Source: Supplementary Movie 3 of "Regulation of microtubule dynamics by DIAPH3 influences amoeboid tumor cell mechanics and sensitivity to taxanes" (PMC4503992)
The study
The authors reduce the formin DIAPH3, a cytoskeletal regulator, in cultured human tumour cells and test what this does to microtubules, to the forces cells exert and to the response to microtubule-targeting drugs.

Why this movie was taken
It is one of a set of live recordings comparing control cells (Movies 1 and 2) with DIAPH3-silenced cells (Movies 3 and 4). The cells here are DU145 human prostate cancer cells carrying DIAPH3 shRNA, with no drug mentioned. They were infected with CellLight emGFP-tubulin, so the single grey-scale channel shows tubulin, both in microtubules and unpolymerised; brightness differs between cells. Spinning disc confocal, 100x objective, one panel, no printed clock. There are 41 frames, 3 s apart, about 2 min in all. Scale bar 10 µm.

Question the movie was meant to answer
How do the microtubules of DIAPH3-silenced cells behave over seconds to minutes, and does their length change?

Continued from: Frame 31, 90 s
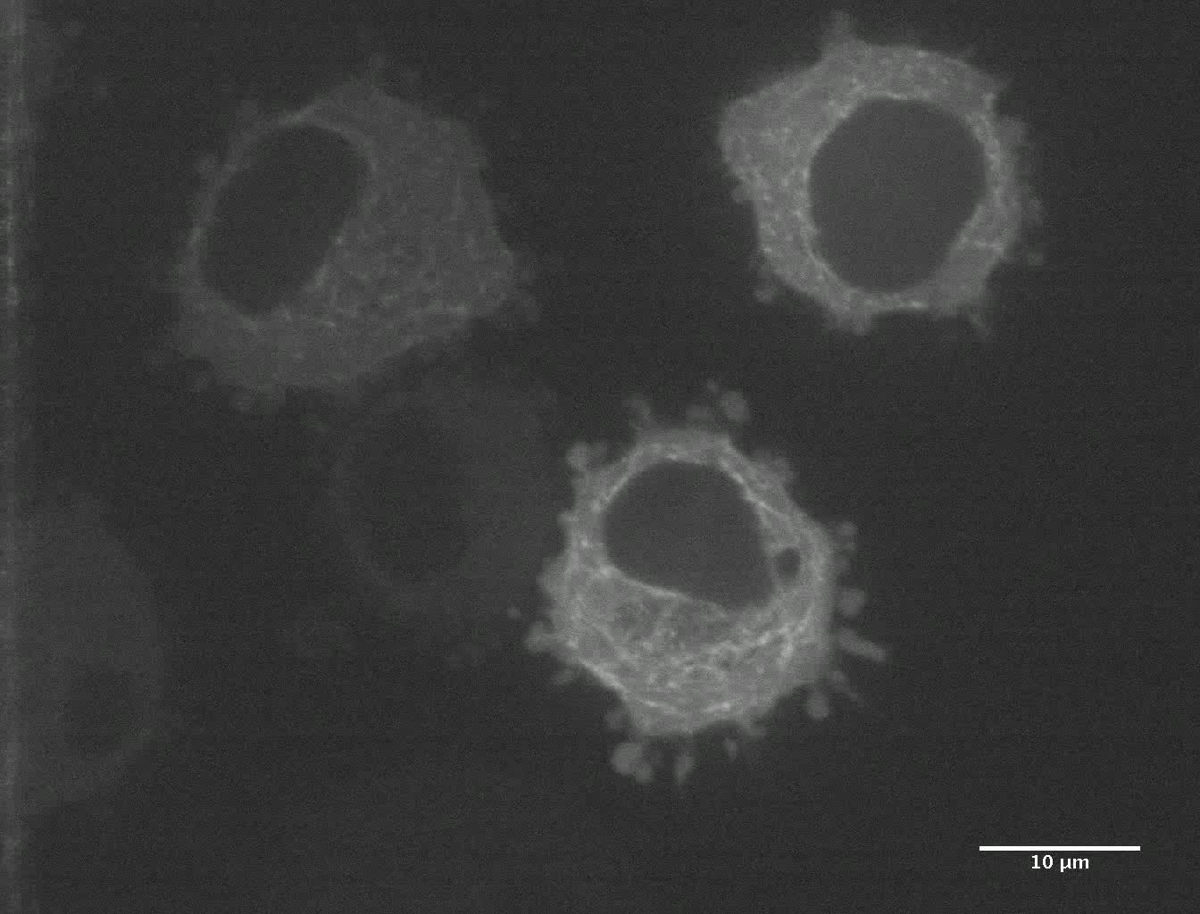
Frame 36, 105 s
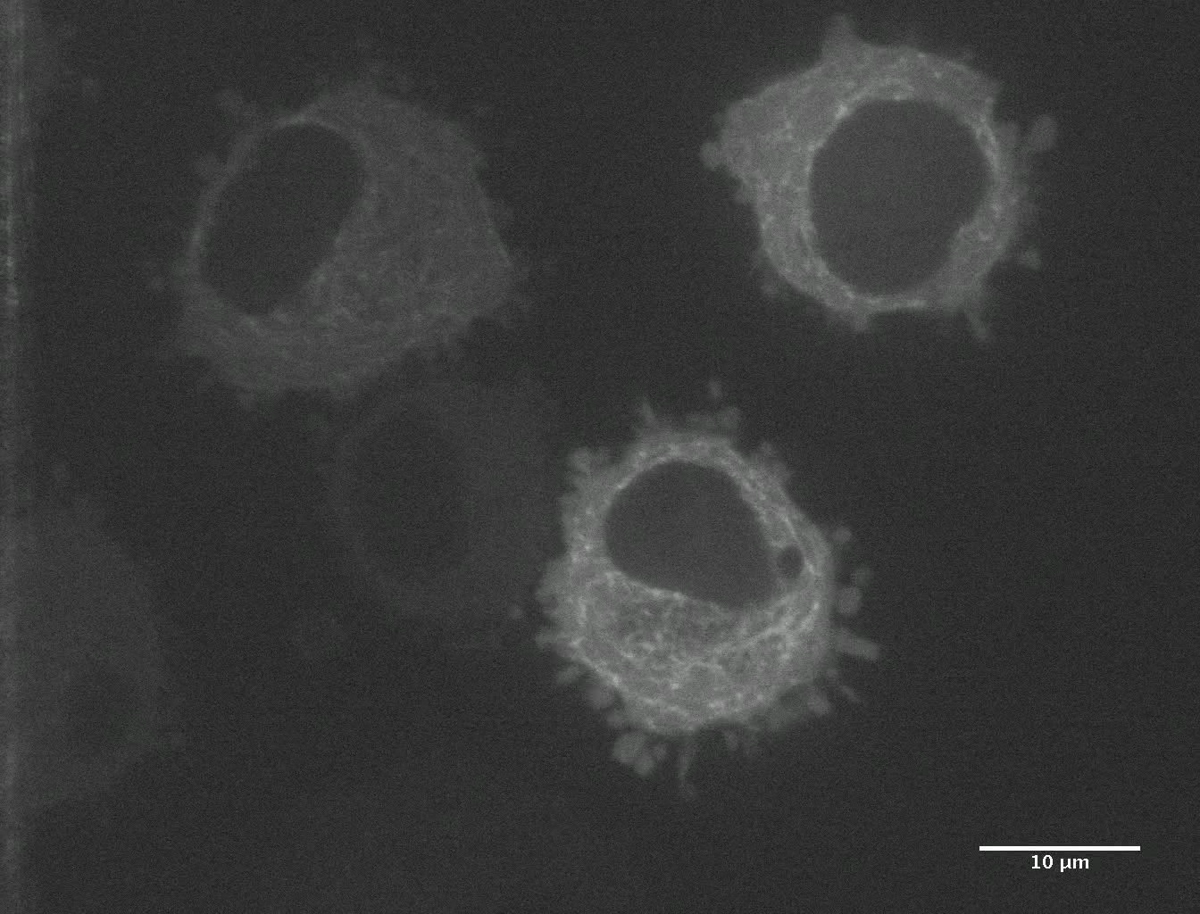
Pressure-driven blebbing continues in both bright cells, at sites that fail independently. The other bright cell, which has raised blebs since 15 s, produces one at its corner within a single interval, between 93 and 96 s, and a second on the opposite flank grows to about 2 µm from 99 to 105 s. In the brightest cell, a broad, low bleb about 3 µm long spreads along the margin beside an existing round one at 96 s, also within one interval, as if a wider stretch of membrane came free at once. Withdrawal goes on elsewhere: the bleb held on the opposite side margin since 48 s is now only a stub, completing a cycle of less than a minute, and the oval bleb at the nuclear end shrinks toward the cell. At the pole away from the nucleus, a small protrusion becomes a thin stalk, perhaps a partly withdrawn bleb or a membrane tether.

The microtubule array stays dense, and filaments along the nuclear edge persist. The brightest cell's curved bundle, running from below the nucleus toward the side margin, is at its clearest from about 93 to 105 s, showing that polymer here survives through continuing surface change. The filament beside the other bright cell's nucleus breaks up after about 96 s into a compact spot. That loss could be shortening, but without a visible retreating end, movement out of focus fits equally well.

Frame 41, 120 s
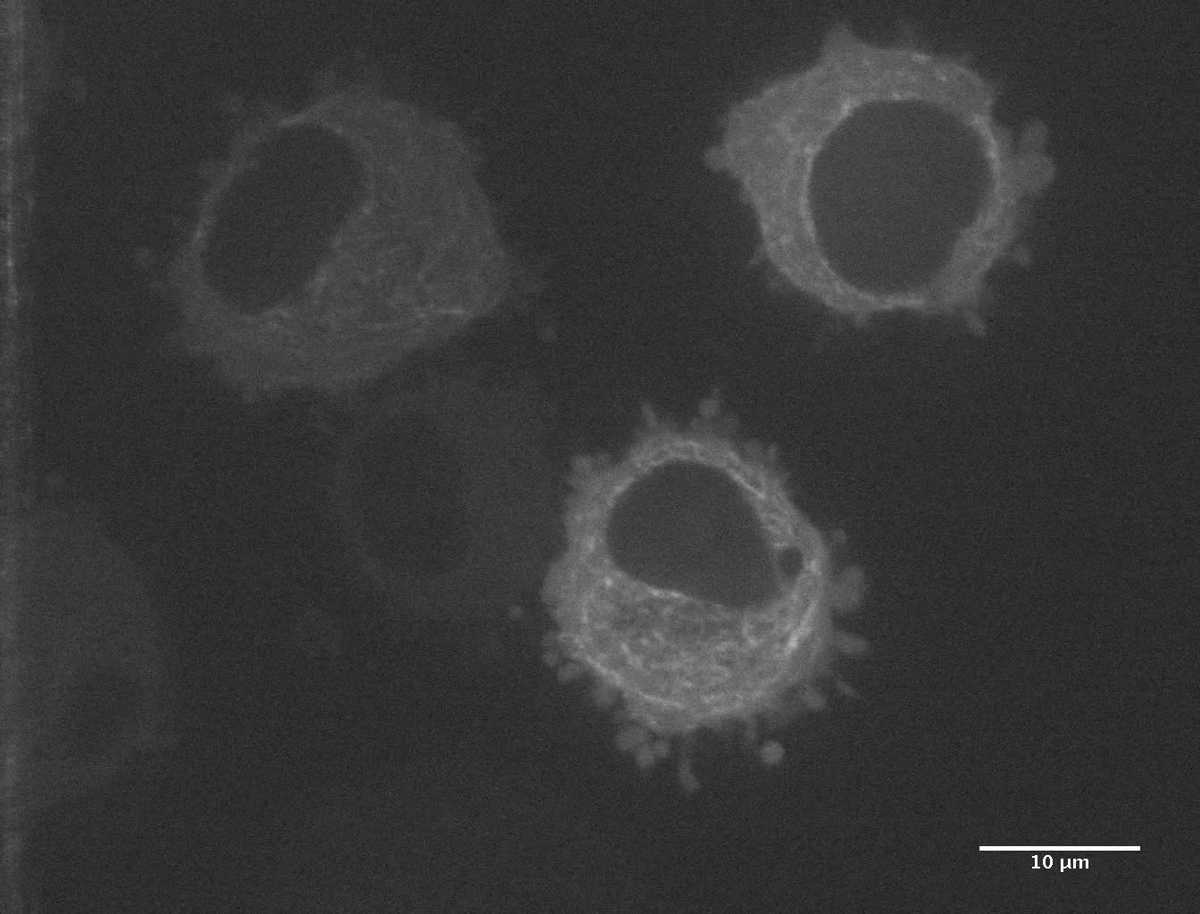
The cells end the movie as they began it, with restless surfaces over a microtubule array that stays polymerised. In the brightest cell, a round bleb about 1.5 µm across, faint at 114 s, is bright at the pole away from the nucleus by 117 s; no neck is resolved, so it may be attached out of plane or partly entering focus. The bleb below the vacuole-like compartment keeps its size until 114 s and abruptly broadens to over 2 µm at 117 s, taking in the place of a faint neighbour. A bleb can thus re-expand after a long plateau, probably when adjacent membrane comes free. The large pole bleb shrinks slowly beside two smaller separate ones. The other bright cell adds a lobe beside an existing flank bleb at 111 s, again next to a patch that had already failed.

Nuclear-edge filaments persist. As the brightest cell's inner curved bundle loses definition after 108 s, a bundle along its side margin sharpens from 108 to 117 s; lateral sliding, bundling or a changed section could link the two. In the dimmer cell, a short bar of about 2–3 µm brightens by 114–117 s, without an advancing tip.

Over two minutes the brightest cell's area in the plane has fallen by about 12% while its nucleus has not changed, so the cell body has rounded and probably retracted. The movie supports persistent polymer and continual blebbing, but neither a measurable length change nor, on its own, an effect of DIAPH3 loss.

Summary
These DIAPH3-silenced DU145 cells stay in interphase, with a dense microtubule array around the nucleus beneath an unstable surface. Blebs appear throughout. In the brightest cell, they reach about 2 µm within one or two frames (3–6 s, 36–39 s, 45–48 s), hold for about 10–30 s, and many then shrink over tens of seconds, as beside the vacuole-like compartment from about 51–57 s and on the opposite side margin from 78 s. In other blebbing cells, pressure inflates membrane freed from the cortex and rebuilt actomyosin withdraws it (PMC9337749); actin is not labelled here. The blebs carry diffuse tubulin without resolvable filaments. The other bright cell blebs similarly, from 15 s onward.

Microtubules along the nuclear edge persist, while filaments elsewhere sharpen and fade as they move or the optical section shifts. Slowly, the cell bodies draw in: from 0 to 120 s the area in the plane falls by roughly 12% in the brightest cell, whose nucleus keeps its size, and by about 9–13% in the two others. Tubulin signal also falls smoothly by more than half, as expected from bleaching and matched by a large fall in the controls, so dimming does not show polymer loss.

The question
The movie answers partly for behaviour and not at all for length change. Polymer persists from 0 to 120 s, and the array neither collapses nor visibly expands. Filaments rearrange within seconds: a straight one kinks in the dimmer cell by 30 s, others emerge by 75 s, a curved bundle is clearest at 93–105 s, and a side-margin bundle sharpens from 108 to 117 s. No filament end can be followed. Speed alone does not exclude growth, since microtubules in other cells add about 0.3 µm/s and sometimes more (PMC6698575), but filaments strengthening along their length favour focus, sliding or bundling. Slow shortening or normal dynamic instability could be hidden by crowding, haze and bleaching.

The control movies look different. Their cells are spread and elongated, with a clear centrosomal focus and long filaments crossing the nuclear region, whereas cells in both silenced movies are compact, without one. This fits altered organisation after DIAPH3 loss, but the focal planes differ and there are only two movies of each kind, so it does not measure filament length.

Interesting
1. The silenced cells retract and round up (compare 0, 60 and 120 s). Cells in the second silenced movie also lose about 8–15% of their area in the plane, while the part of the control cell in view in one control movie loses under 2%. Rising contractility, weakening adhesion or light stress could cause this; I am fairly sure of the change in the brightest cell, less sure of its cause or that focus adds nothing. Z-stacks, lower light doses and myosin inhibition would test it.

2. As the brightest cell rounds, bundles lie in arcs (93–105 s), then along the side margin (108–120 s), where filaments were crossing and the outline spikier at 0 s. Retracting cortex may bend or push microtubules, as the kinked filament near the dimmer cell's corner (27–36 s) also suggests. I am moderately sure of the pattern, not the cause. Co-imaging actin and EB1 would separate bending from new growth.

3. Bleb turnover, more than the presence of blebs, may separate these cells from controls. One control cell carries similar marginal lobes that hardly change in two minutes, while the brightest cell here replaces its blebs repeatedly, sometimes beside earlier ones, as in the other bright cell at 111 s. A weakened cortex is one explanation; cell shape or focal height is another. Confidence is moderate for the contrast and low for the cause. Mapping blebs with membrane, F-actin and ezrin markers, in matched planes of control and rescued cells, would test any DIAPH3 role.

